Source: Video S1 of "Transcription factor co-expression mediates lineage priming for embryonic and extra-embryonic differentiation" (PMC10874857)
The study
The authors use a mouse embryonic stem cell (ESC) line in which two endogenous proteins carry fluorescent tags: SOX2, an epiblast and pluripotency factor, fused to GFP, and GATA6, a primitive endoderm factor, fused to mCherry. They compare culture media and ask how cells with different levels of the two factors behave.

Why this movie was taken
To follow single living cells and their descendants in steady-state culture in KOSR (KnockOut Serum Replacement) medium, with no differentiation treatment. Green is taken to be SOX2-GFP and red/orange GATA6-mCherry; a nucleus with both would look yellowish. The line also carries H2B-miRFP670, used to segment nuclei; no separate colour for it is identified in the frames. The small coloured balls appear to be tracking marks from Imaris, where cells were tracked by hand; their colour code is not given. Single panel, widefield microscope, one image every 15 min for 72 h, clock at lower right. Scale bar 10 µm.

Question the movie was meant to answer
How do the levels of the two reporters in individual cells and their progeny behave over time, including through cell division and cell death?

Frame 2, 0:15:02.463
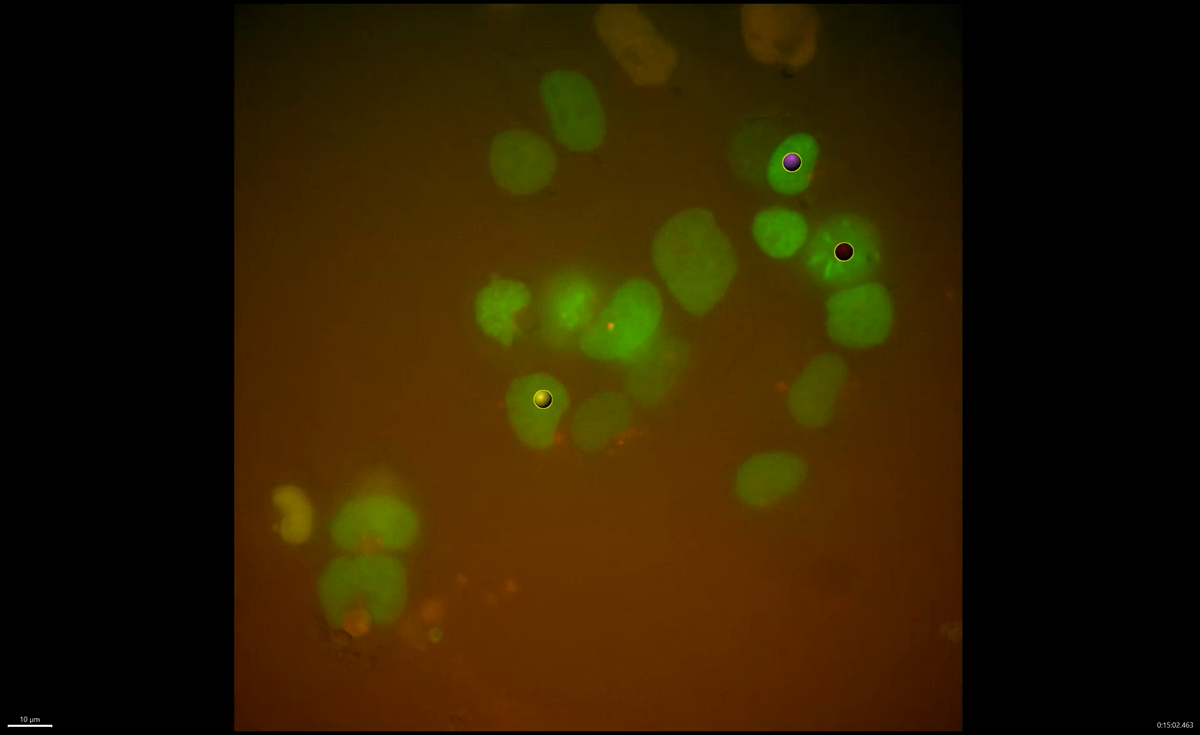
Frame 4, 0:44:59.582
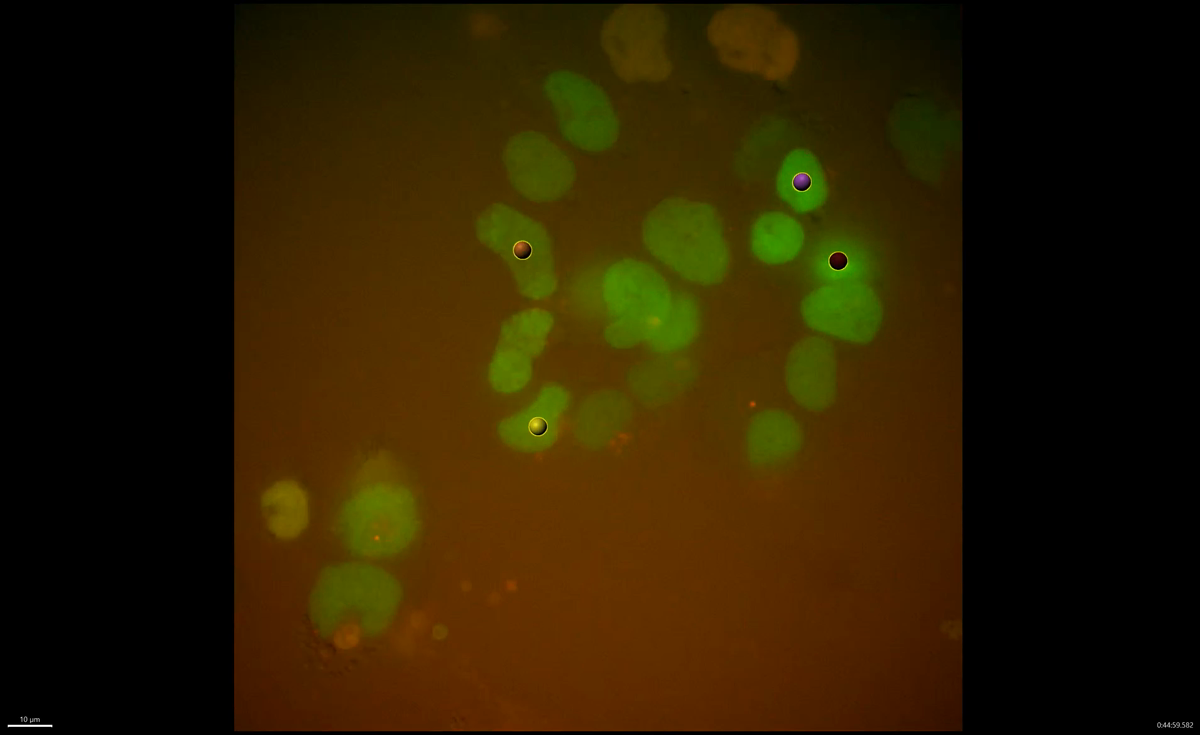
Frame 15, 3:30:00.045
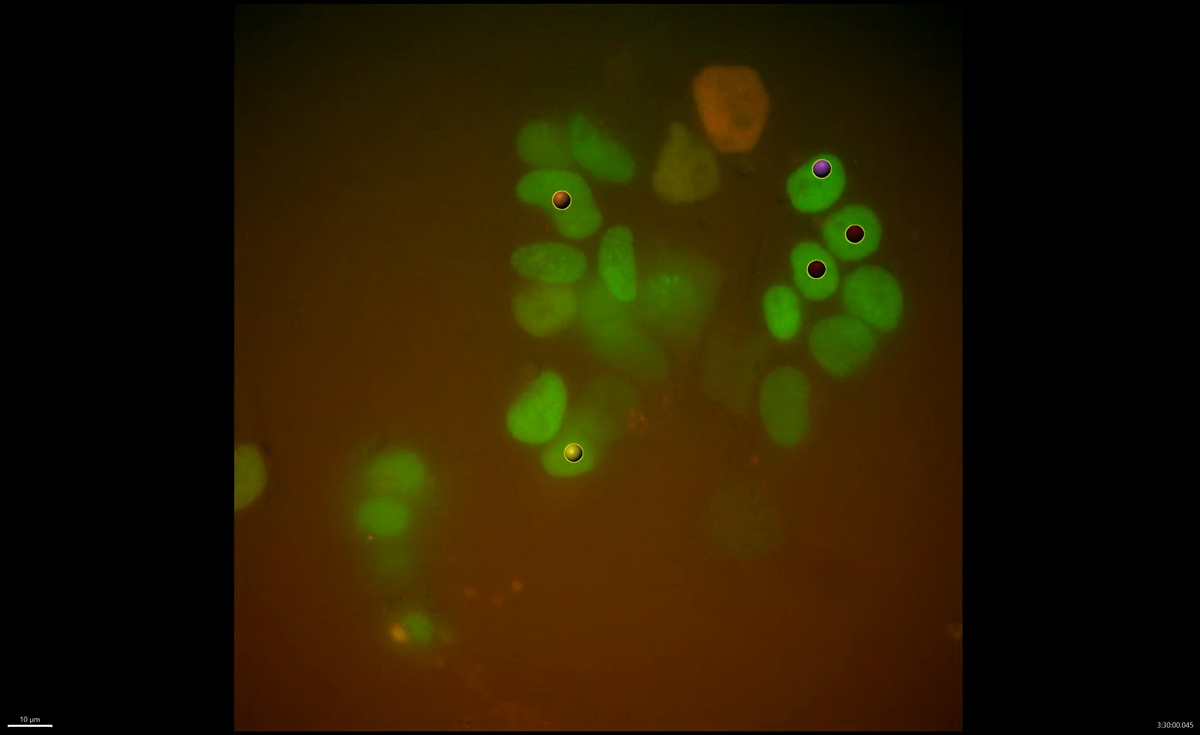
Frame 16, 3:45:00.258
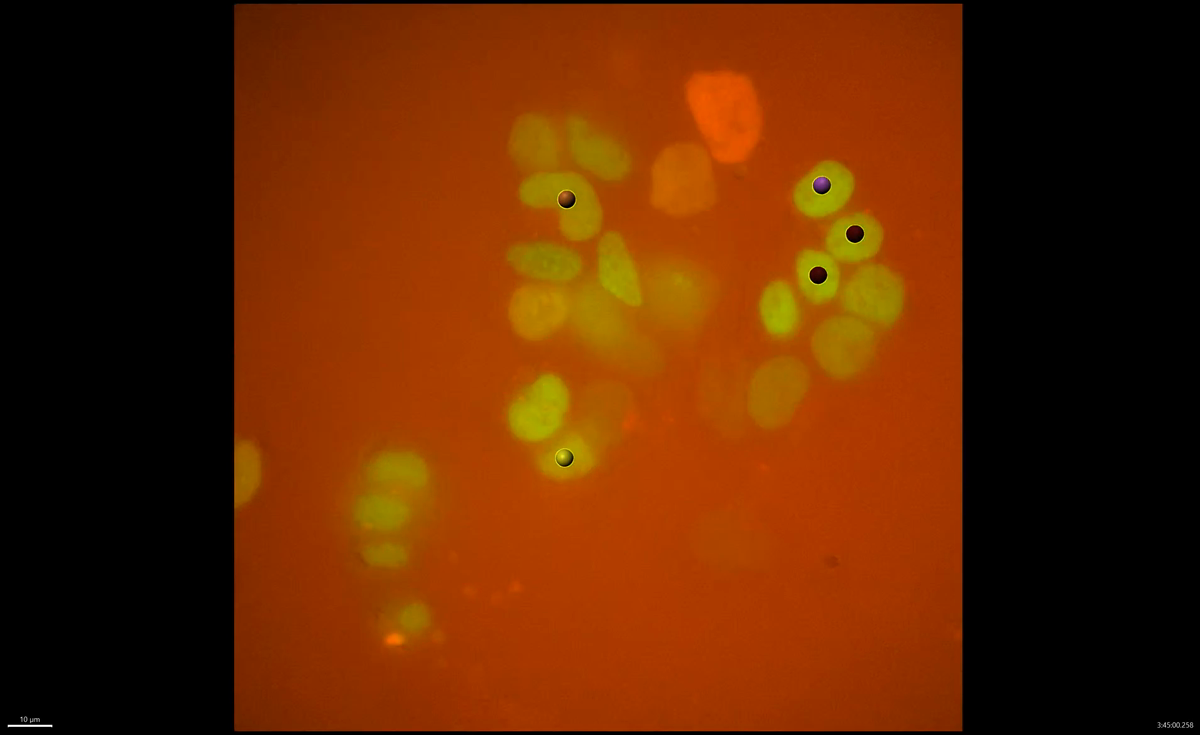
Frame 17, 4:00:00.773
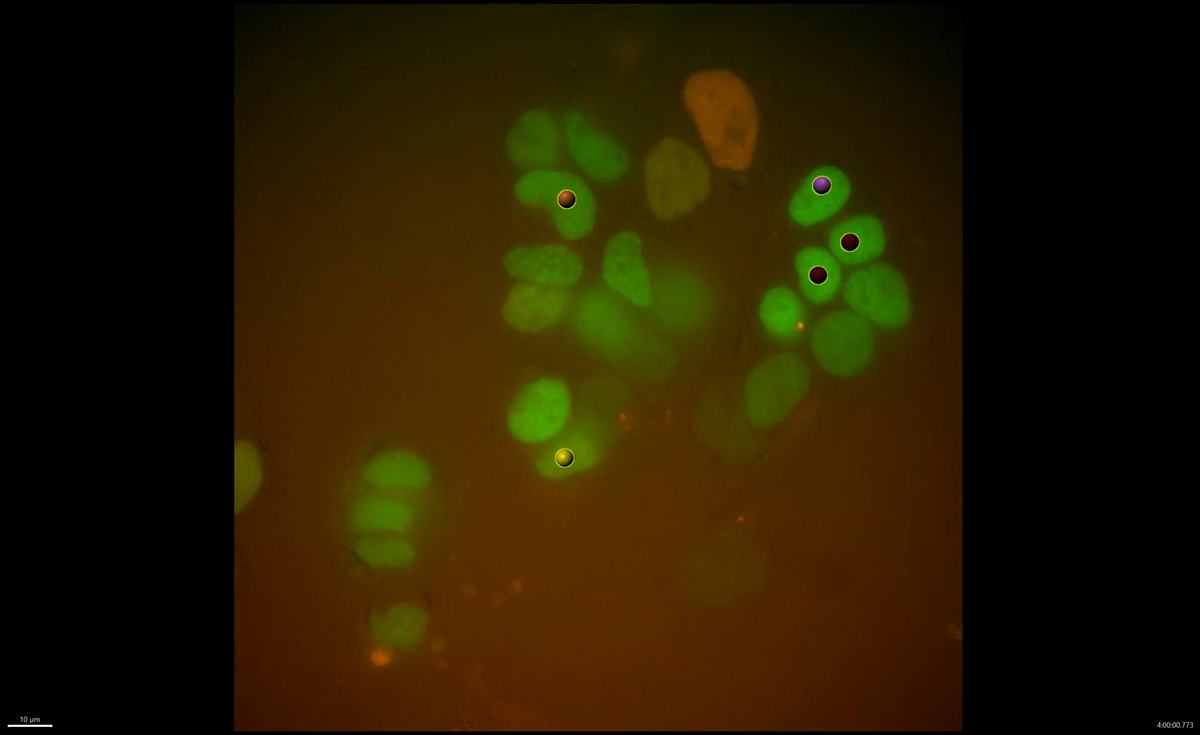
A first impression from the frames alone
Division timing looks lineage-specific: slow in the long-lived SOX2-high family, fast in the families that produce GATA6-high cells. The crescent cell was born near 0:15. It divided near 19:00, its daughters near 44:00, and one granddaughter by 68:45; the other three marked granddaughters appear undivided at 72:00. That gives intervals of about 19, then 24-25 h or longer. The family of the two sisters' neighbour divided by 14:45, at about 29:30-31:00, 45:00-47:30 and 61:00-64:30, so about 15-16 h per cycle. The two sisters' family was also fast (1:30, about 17:00, before 36:45, then 47:30-49:00). The slow family held SOX2 for two generations, while the fast ones gave SOX2-dominated, mixed and GATA6-high cells. Cycle length may be inherited and linked to how stable the state is. Only three families are available, and position is a confounder, so the link is inference.

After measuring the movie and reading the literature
One slow-dividing cell family, no shown fate link
One of four marked stem-cell families in the movie divides every 20-25 hours instead of about 16, as the authors' own family tree already shows, but nothing here ties that slowness to a stable fate, and a slow neighbour means that location may be part of the cause.

Mouse ESCs in this culture usually divide about every 16 h, and related cells often share a cycle length. The first reader noticed one slow family and proposed that slowness goes with a durable SOX2 state. That link cannot be established here, because there is only one slow kindred.

The timing is real. The crescent cell is born at frames 1-2 and divides at 82, its daughters at 176 and 178, one granddaughter at 276: four of four completed cycles last 20-24.9 h, and three granddaughters are undivided at about 28 h. The two comparison families average 16.1 and 16.5 h over 25 cycles but range from 13.5 to 20.7 h.

The contrast with GATA6-producing families is selective. A fourth tracked family was left out: its founder took at least 19.75 h, was red-dominant before dividing, and its two red daughters never divided again and are marked dead. The slow crescent family itself switched, in two of four granddaughters. Some branches cycling at 15-17 h stayed SOX2-positive to the end. Exits from SOX2 were 2 in 144 cell-hours in the slow family and 4-6 in 347 h elsewhere; the rate ratio is near one but its interval runs from about 0.1 to 8, so this shows no link without excluding one. Over the authors' larger set, SOX2-positive cells divide fastest.

Family resemblance partly survives. The crescent's untracked sister took 16 h, yet her two daughters took about 23 and 24.5 h, like the crescent's own two. Outside this kindred, cousins correlate weakly (12 pairs, p=0.046) and sisters do not reach significance (10 pairs, p=0.23). Location competes with inheritance: of three unrelated neighbours, one took about 22 h, one about 16 h and one was uninformative. Long, ragged mitoses and lobed nuclei suggest stress in this kindred; that cause is untested.

The source already plots all four families. Fig S4A is the dendrogram of Video S1's starting cells, and its branch points match the movie; Fig S4C gives cycle length by state. Figs 1 and 2 hold no tracking data. Correlated cycles among sisters and cousins, and slower endoderm-primed ESCs, were reported in PMC9417417. What is left as new is a description of one kindred. I judge the finding real in timing, selective in comparison, displayed by the authors, and without a shown link to fate.

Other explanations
1. Location or time slows that part of the colony (about 35% as a main contributor; raised after checking neighbours). For: an unrelated SOX2+ neighbour born about frame 51-53 divided at about 138-141, about 22 h; a large dim green neighbour present at frame 44 divided only at about 106-115, at least 15.5 h. Against: a DP neighbour went from mitosis at about 70-72 to mitosis at about 130-138, about 16 h. Three neighbours followed by eye: one slow, one fast, one uninformative. Birth time does not predict length in the other two families (rho -0.10).
2. Mitotic or genomic damage or light stress in this kindred (about 25%; compatible with the above). For: lobed nuclei, blebs, a niece in mitosis from about 154 to 164 with ragged telophase. Against: no damage or DNA-content measure; other mitoses also exceed an hour.
3. Slow cycling stabilises SOX2 (about 5%). For: about 44 h without a switch. Against; the exit-rate interval is too wide to exclude it.
4. State sets speed, GATA6 slowing the cycle. For: S4C. It cannot explain the crescent's first two generations, slow while SOX2+.
5. Tracking error (under 5%): anaphases are visible at the branch points.
Probabilities overlap because 1 and 2 can both feed kin resemblance.

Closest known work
Nearest: PMC9417417 (passages opened; eLife 2022). Mouse ESCs in NACL: cycle length correlates between sisters and cousins, not mother-daughter; this is reduced or lost with MEK or FGFR inhibition; Low-Hhex cells divide faster than High-Hhex (14.67 vs 17.33 h). Same: kin-correlated cycles, endoderm-primed cells slower. Differs: Hhex reporter, NACL. Left as new: only the description of one kindred in KOSR.
PMC7018508 (passages opened): long-range cousin correlations, mouse ESC data included. Differs: cell-cycle and growth model, no SOX2/GATA6 fate readout.
PMC6541595 (passages opened): sisters highly correlated, mother-daughter low, colonies differ in mean. Differs: ground state and formative transition.
PMC8353490 (not opened; abstract): kin memory in ESC state transitions.
PMC10874857 (source, passages opened).

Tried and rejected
Slow cycling protects SOX2: no support, test underpowered. Fast cycling marks GATA6 producers: against it are the yellow family and dark-red branch D.R, 18.9 then 20.3 h before two GATA6+ cells. Excluding location: failed, as one of three neighbours was slow. Sister correlation outside the kindred: not significant. Automatic blob tracking of the sister made a 36 px jump, so she was followed by eye. Dark-ball detectors gave no output.

